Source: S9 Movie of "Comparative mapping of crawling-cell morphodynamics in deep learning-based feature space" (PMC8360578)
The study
The authors use a neural network trained on outlines of migrating cells to measure cell shape, and compare real cells with a phase-field computer model of a crawling cell.

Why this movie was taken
It sets a real cell next to simulations picked by the shape score. Left, "Dictyostelium (veg)": an undifferentiated (vegetative) AX4 cell, shown in grey on black, migrating freely on uncoated coverglass. The methods say Dictyostelium cells expressed Lifeact-mNeonGreen (an F-actin label) and vegetative cells were imaged every 15 s; whether the movie shows every frame is not stated. Right, two simulated cells, "Score-D(veg) Rank1" (top) and "Rank2" (bottom), ranked by similarity of time-averaged shape to the vegetative data. Colours here are model variables, not stains: V (red), local protrusion signal; U (green), the form converted into V; W (blue), polarity variable that sets where the edge is pushed outward. Each panel has its own 10 µm scale bar. No clock is printed.

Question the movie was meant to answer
How do the shape and movement of the real cell and the simulated cells change over time, and how do they compare?

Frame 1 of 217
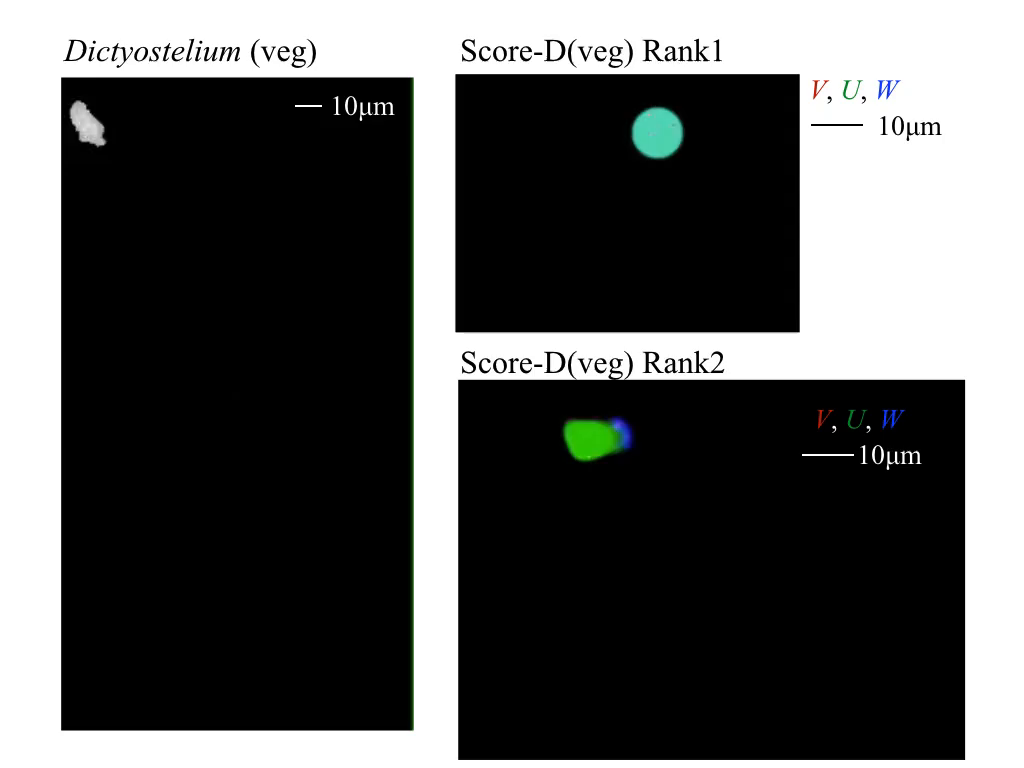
A vegetative Dictyostelium cell crawls by polymerising branched actin under its membrane. In other studies, excitable patches of active Ras arise without any gradient and recruit PI3K (PMC6432713). Ras activity favours Arp2/3-driven protrusion, while a myosin II cortex resists it at the flanks and rear (PMC7465517). Growing axenic cells also make macropinocytic cups, which there far outnumber pseudopods (PMC5154761), so an outline alone may not tell the two apart. Recently fed cells start pseudopods in many directions and turn often (PMC2729374). The model reduces this to a few variables: U converts to V, which signals local protrusion, and W sets where the edge is pushed outward. The comparison tests whether those rules can reproduce the real cell's shapes and, less directly, its movement, since the simulations were ranked on time-averaged shape alone.

The real cell is already asymmetric, about 20 µm long and half as wide, with a knobbly margin that suggests several small protrusions or retracting remnants. Its Lifeact signal looks nearly even, so one frame cannot show which end leads. The Rank1 cell is unpolarised: a 10 µm disc with U, W and perhaps a little V mixed evenly and no front, probably its starting condition. The Rank2 cell has already broken symmetry, with W confined to its narrower end and U filling the broad body, so it should advance W-end first.

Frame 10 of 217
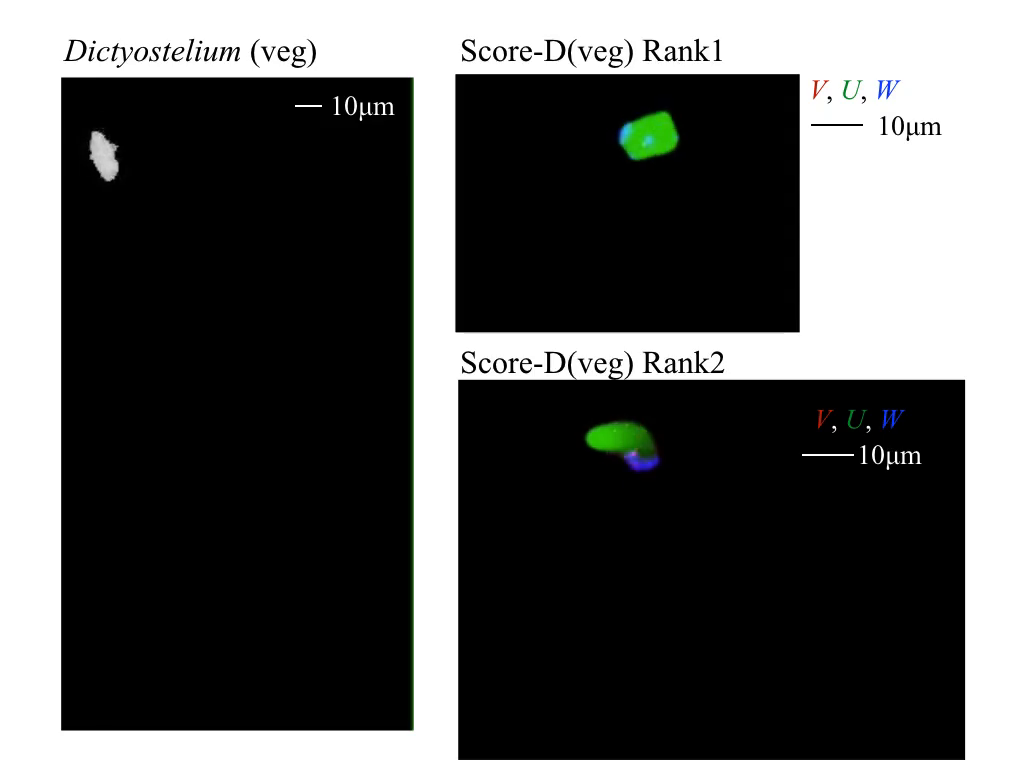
The real cell now shows which end leads: it has crawled about 13 µm along its long axis, toward the end that pointed away from the nearest corner of the field. It stays near 20 µm long, so protrusion at the front and retraction at the rear are roughly balanced. Its knobbly margin keeps changing, probably from small actin-driven bumps, but none redirects it. Each image of the real cell is held for two movie frames, so this stretch holds only five steps; if images are 15 s apart, the cell moves at about 10 µm/min.

The Rank1 cell is breaking symmetry. Its even W breaks into patches, and the edge bulges where a patch reaches it. W appears on different sides in turn, so the disc becomes a squarish cell that barely moves, as expected if competing fronts pull it in different directions.

The Rank2 cell advances W-end first, as predicted, then turns: its W cap slides to one flank and pushes out there, bending the body while the U-rich rear follows. U is low behind the cap, with faint V nearby, consistent with local U-to-V conversion.

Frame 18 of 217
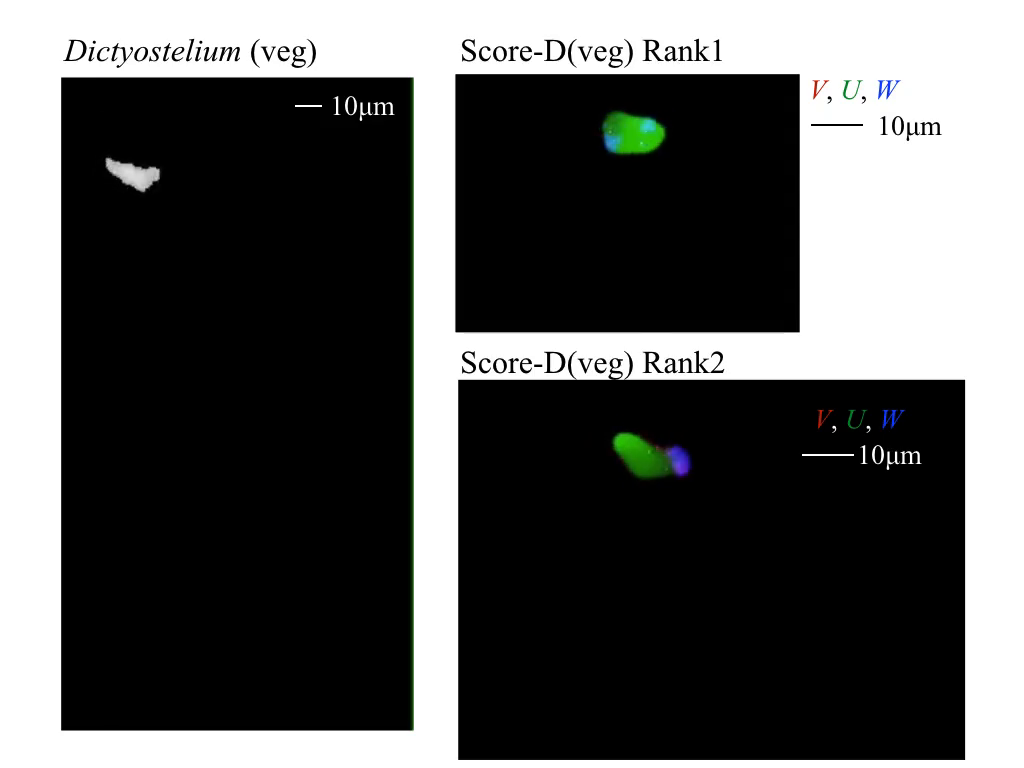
The real cell turns by making a new pseudopod at one side of its front rather than by reversing. The leading end broadens and pushes out sideways while a short projection remains nearer the old heading and then shrinks. The body then swings round behind the new front, leaving a broad, lobed lead and a tapering rear after about 13 µm of net travel. Ras/PI3K activity and branched actin have probably shifted to that side while myosin II draws in the tail, though this nearly even Lifeact signal cannot show either.

The Rank2 cell turns in a similar way, and its cause is visible: the W cap splits in two, one patch fades, and the survivor pushes out a bud on a narrow neck. Faint V reappears around this cap, supporting local U-to-V conversion there.

The Rank1 cell drifts only about 3 µm. One W patch drives a bulge, but then W weakens there and strengthens elsewhere, so no front lasts long enough to carry the cell.

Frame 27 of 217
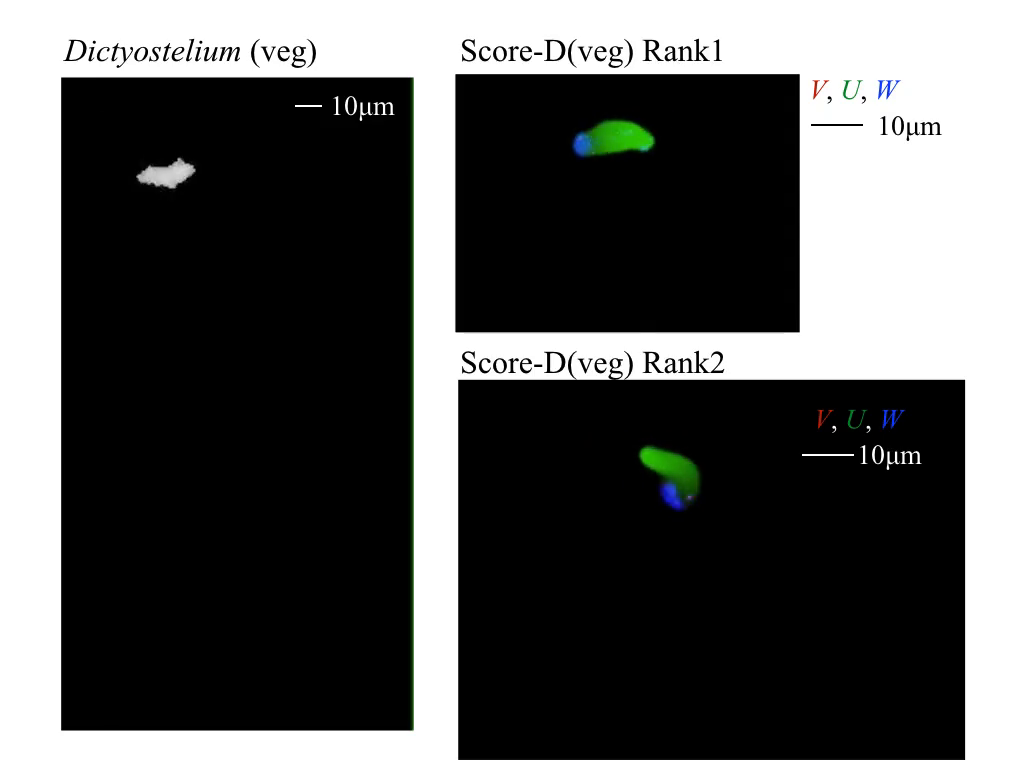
The real cell makes a second turn to the same side, by about 30°, while it rebuilds its front. The broad lead gives way to several short projections on different sides, making the cell briefly star-shaped and then blocky, before it stretches out again behind a lead angled a little further to that same side. It still gains about 12 µm, so losing its streamlined shape costs it little progress. Probably several actin patches competed and one beside the old front won. Two turns in a row to one side depart from the left-right alternation typical of splitting Dictyostelium pseudopods in other work (PMC2920832), so this stretch is not a simple zigzag.

The Rank1 cell now polarises: W leaves one side and gathers into a cap at the other end that persists, stretching the disc to about 16 µm. A weaker W spot at the far end briefly helps arch the body, but the main cap holds and the cell moves about 4 µm.

The Rank2 cell turns without a new front: its W cap slides round the end to one flank, hooking the body. A faint W spot at the rear tip appears and dies, suggesting that the established cap suppresses rivals.

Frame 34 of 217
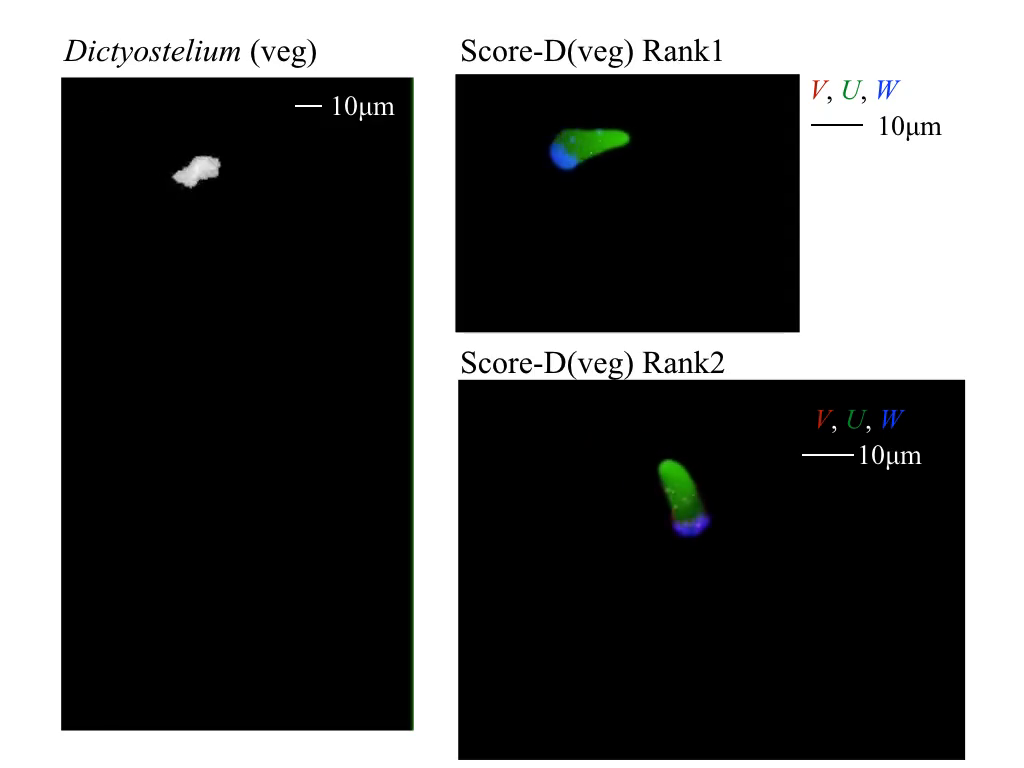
The real cell turns slightly by splitting its front. Its lead forks into two pseudopods, giving a Y shape with the old rear as the stem. The arm nearer its previous angled heading survives while the other shrinks away, and the body then shortens into a compact form. The cell gains about 11 µm, so the losing arm costs it little progress. This visible contest supports the earlier guess of competing actin patches; probably the winner kept its Ras/PI3K signal and Arp2/3 activity while the loser's cortex contracted.

The Rank1 cell strengthens its polarity. A W spot flares at the rear tip and vanishes, while the W cap widens the front and then gathers toward one corner, starting a turn. The rear narrows, and the cell advances about 5 µm.

The Rank2 cell unhooks as its W cap swings across the end to the other flank and then spans the whole tip. The body straightens behind it, with faint V along the margins near the cap. Neither simulated cell forks as the real cell did.

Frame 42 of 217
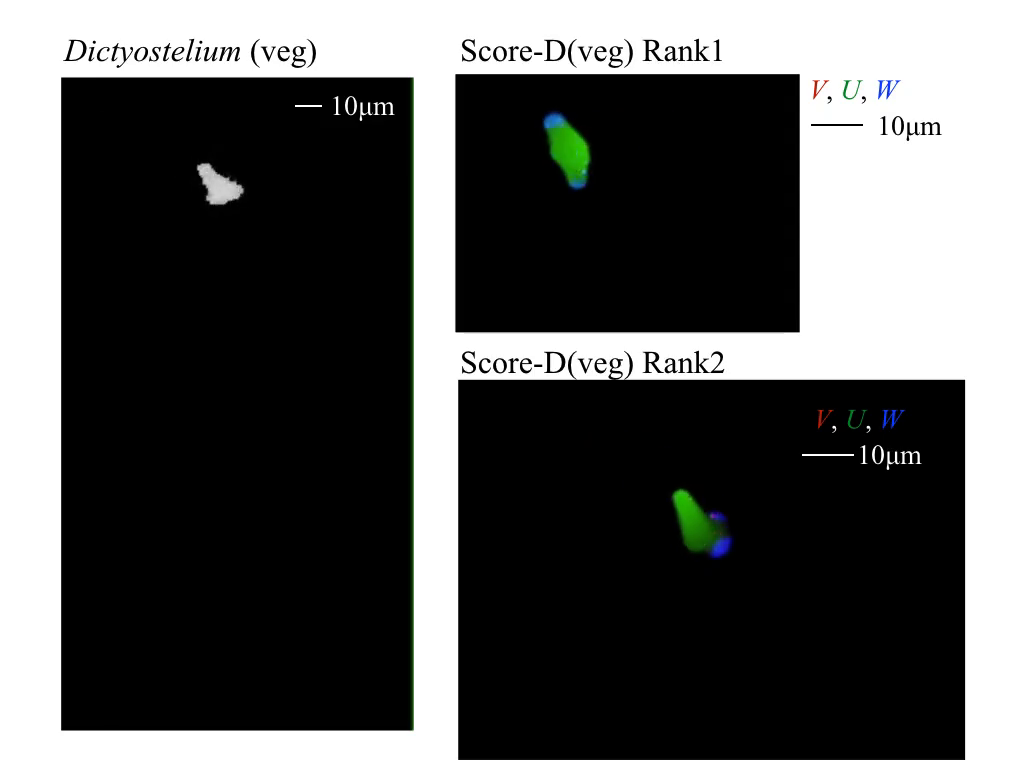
The real cell turns sharply, by about 60°, because a new pseudopod on its flank takes over from the old front. The body rounds up as it extends a short projection sideways. Cytoplasm moves into this projection, making a two-lobed cell with a waist, and the rear lobe then shrinks to a narrow tail behind a broad, two-cornered lead. The cell gains about 9 µm. Ras/PI3K signalling and Arp2/3 activity have probably started afresh on the flank while myosin II squeezes the rear; the brighter signal during rounding may simply reflect a thicker cell.

Both simulations now divide their fronts too. The Rank1 cell's W cap breaks into patches that move to opposite sides and pull the body into a spindle about 15 µm long, while the old tail is absorbed. Neither cap has won yet, so suppression of rivals is incomplete and the cell shifts only about 3 µm.

The Rank2 cell's W leaves the tip for one flank, drives out a U-poor bulge, and splits into two unequal patches, starting another turn.

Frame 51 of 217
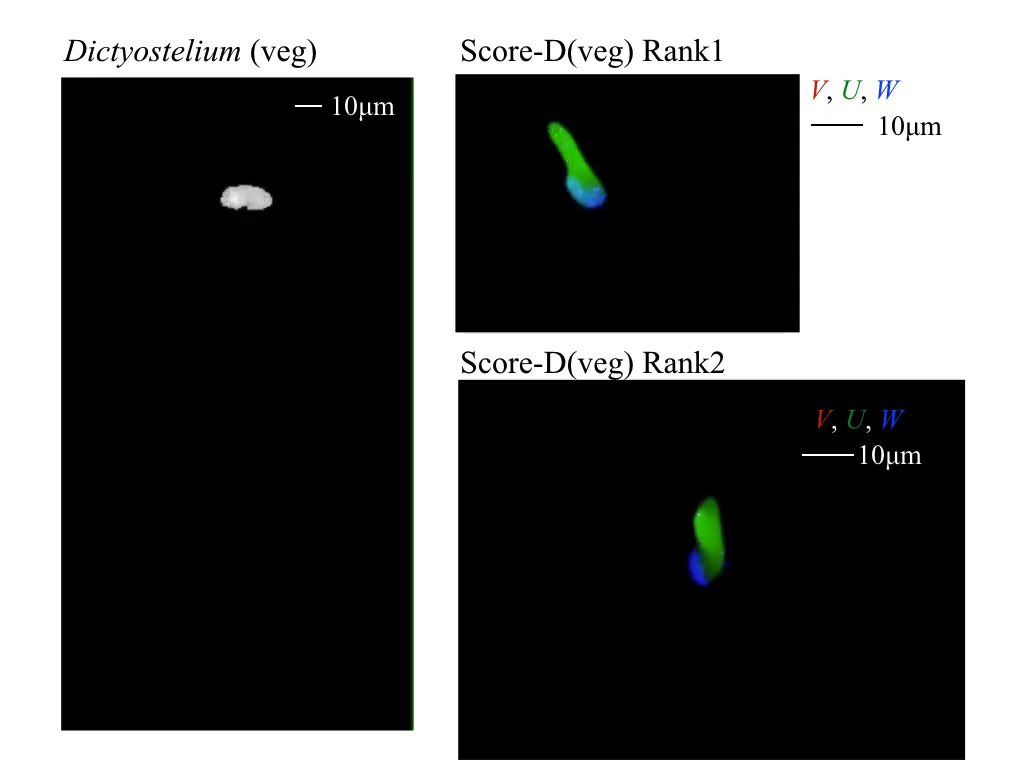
The contests between rival fronts are now resolved in all three cells. The real cell goes through a several-lobed stage, then its two-cornered lead becomes unequal: one corner extends as a narrow arm on the outer side, the other lobe shrinks, and the old tail is drawn in. The cell fills the arm and smooths into an oval about 19 µm long, having moved about 11 µm. Ras/PI3K and Arp2/3 activity probably persisted in the winning arm while the cortex contracted elsewhere. The brighter spot near the rear could be F-actin or simply thicker cytoplasm.

The Rank1 cell's opposed W caps stretch it into a rod. The initially larger cap then disappears and the other broadens into a head drawing a narrow tail, so early size did not decide the winner. In the Rank2 cell, the two W patches separate to opposite ends, one fades, and the survivor shifts onto one flank, starting another turn. Such losses suggest competition for a shared resource or long-range inhibition. Each simulation shifts only 3–4 µm.

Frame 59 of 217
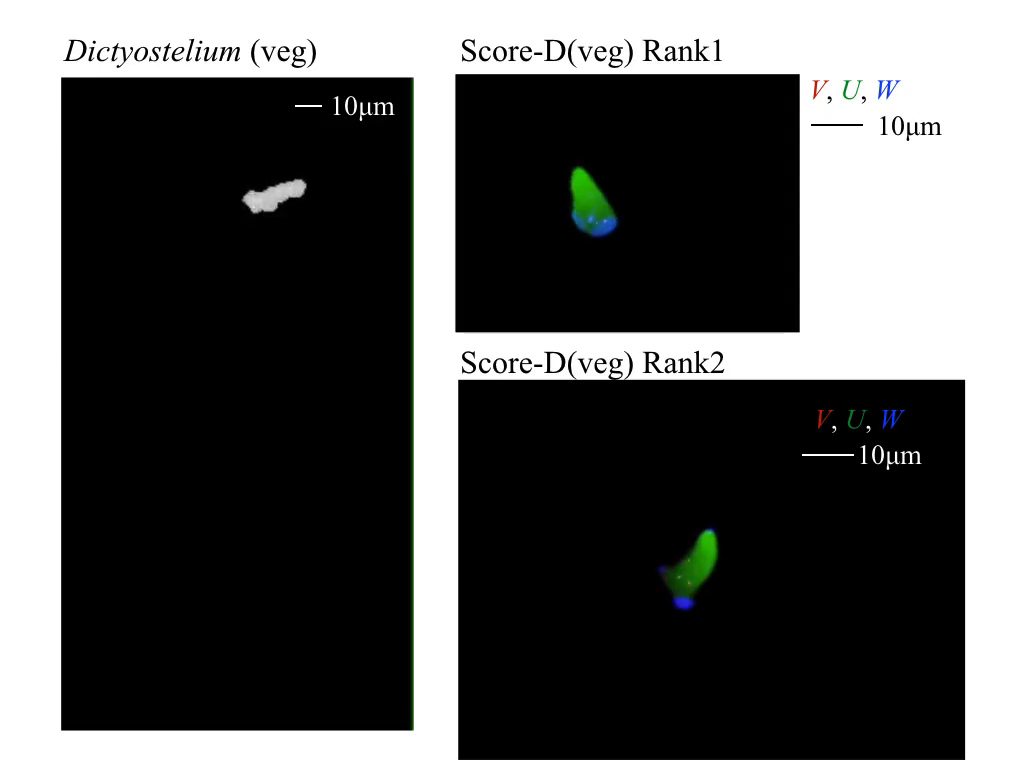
The real cell reorients slightly by losing one pseudopod to a later rival. A blunt pseudopod pushes out of the flank near its front, then a second arm grows from the leading end, giving a three-armed cell. The flank pseudopod thins to a spike and is withdrawn, while the second arm lengthens the body into a rod about 25 µm long. The cell gains about 10 µm. Starting first did not secure the lead. Probably Ras/PI3K and Arp2/3 activity lasted longer in the second arm, while cortical contraction emptied the first.

The Rank2 cell now comes close to this: its W cap splits into two patches that push out separate corners across a U-poor front. One patch is already fading, though its corner remains, and a faint W spot marks the rear tip.

The Rank1 cell keeps a single, widening W cap and moves about 7 µm without turning. Its tail advances faster than its front, shortening it into a teardrop, so unrivalled polarity gives it steadier movement than before.

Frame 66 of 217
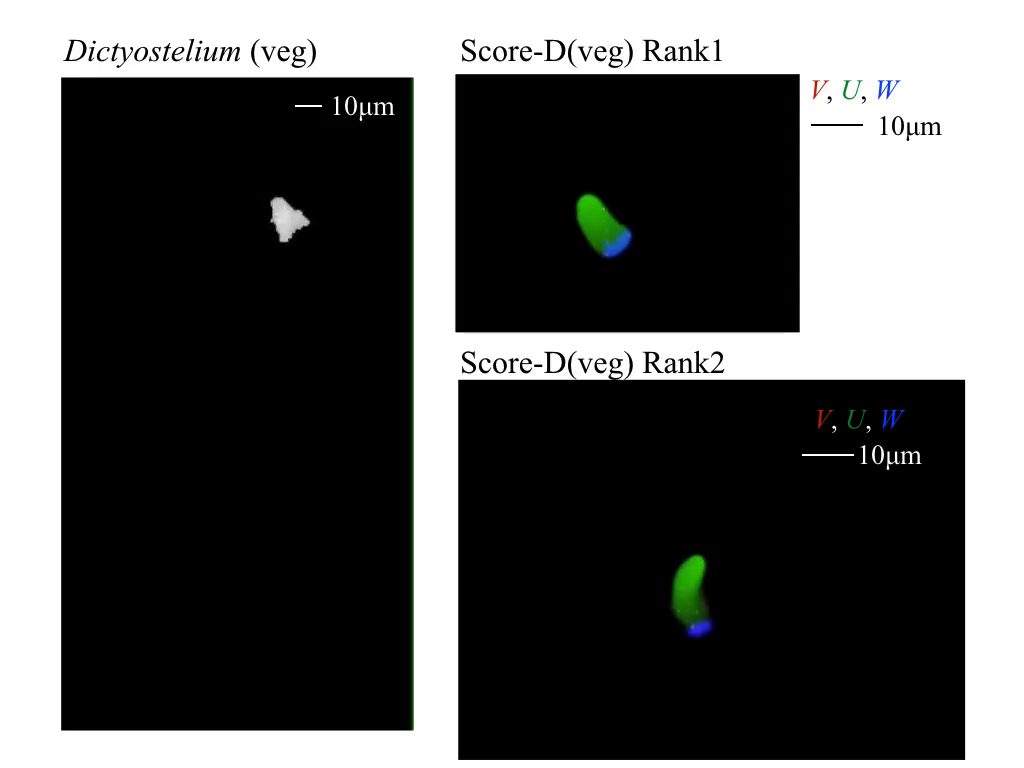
The real cell turns by roughly a right angle, abandoning its rod axis for a new pseudopod on its flank. A broad lobe pushes out near the leading end of the rod while that end thins to a spike. Cytoplasm fills the lobe, making a waisted body that contracts into a compact form and then grows three corners. The cell moves about 10 µm. Ras/PI3K and Arp2/3 activity probably started afresh on the flank, with cortical contraction emptying both old ends. Two corners now point forward, so the next contest appears unsettled.

Both simulations instead suppress their rivals. The Rank1 cell's cap sheds a W patch that raises a shoulder on one flank and then fades, so its polarity was not quite unrivalled. The surviving cap slides to the front's other corner, starting a gentle turn. The Rank2 cell absorbs its losing corner, where faint V lingers longer than W, and loses its rear W spot. Its cap shifts toward the opposite flank, reversing the body's bend. Each advances about 5 µm.

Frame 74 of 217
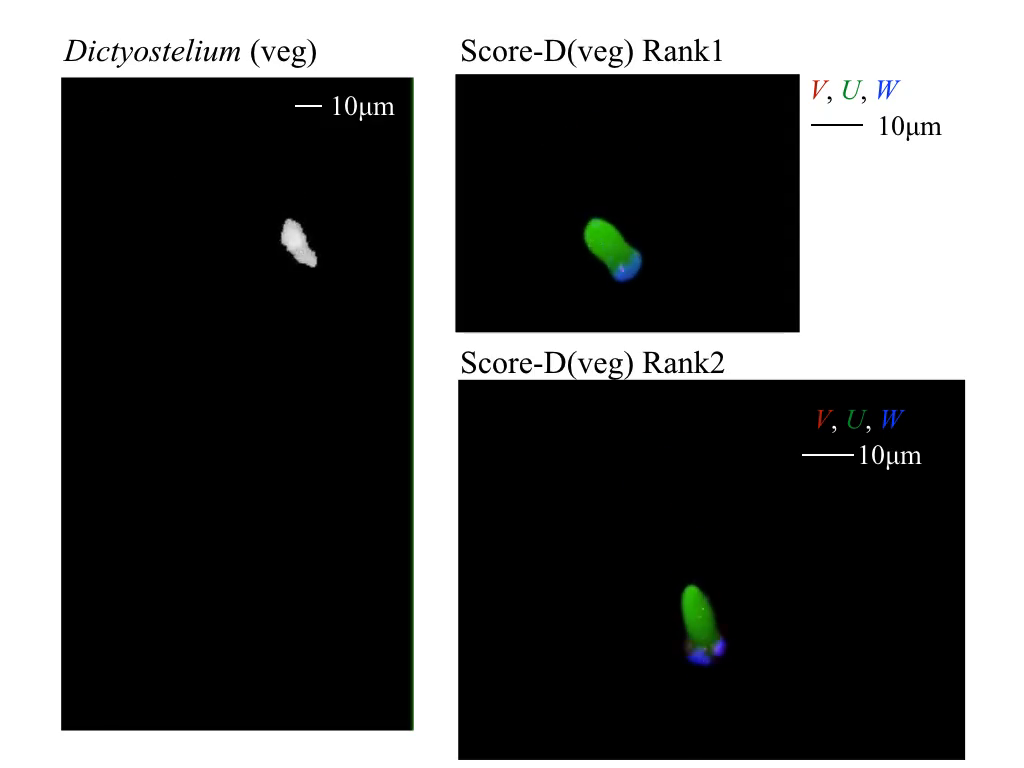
The real cell settles its two-cornered front without a simple winner. The side corner blunts first, the other broadens into a blocky front, and the old end thins to a spike that is drawn in. The compact cell then sends a narrow arm from that broadened end, on a heading between the two corners, and lengthens to about 20 µm, moving about 10 µm. Ras/PI3K and Arp2/3 activity probably restarted or shifted within the shared front, while rear contraction pushed cytoplasm forward. The brighter rear half may just be thicker.

The Rank1 cell's cap sheds another W patch, which travels back along the flank, broadens the body and fades. The front cap survives, with brief V beside it, and a waist forms behind it; the cell advances about 5 µm. Rivals thus keep arising, but lose.

The Rank2 cell grows a W spot on one flank that weakens and reappears nearer the front. Its front now carries two W patches, with V close by, and the body straightens over about 6 µm, leaving its contest open.

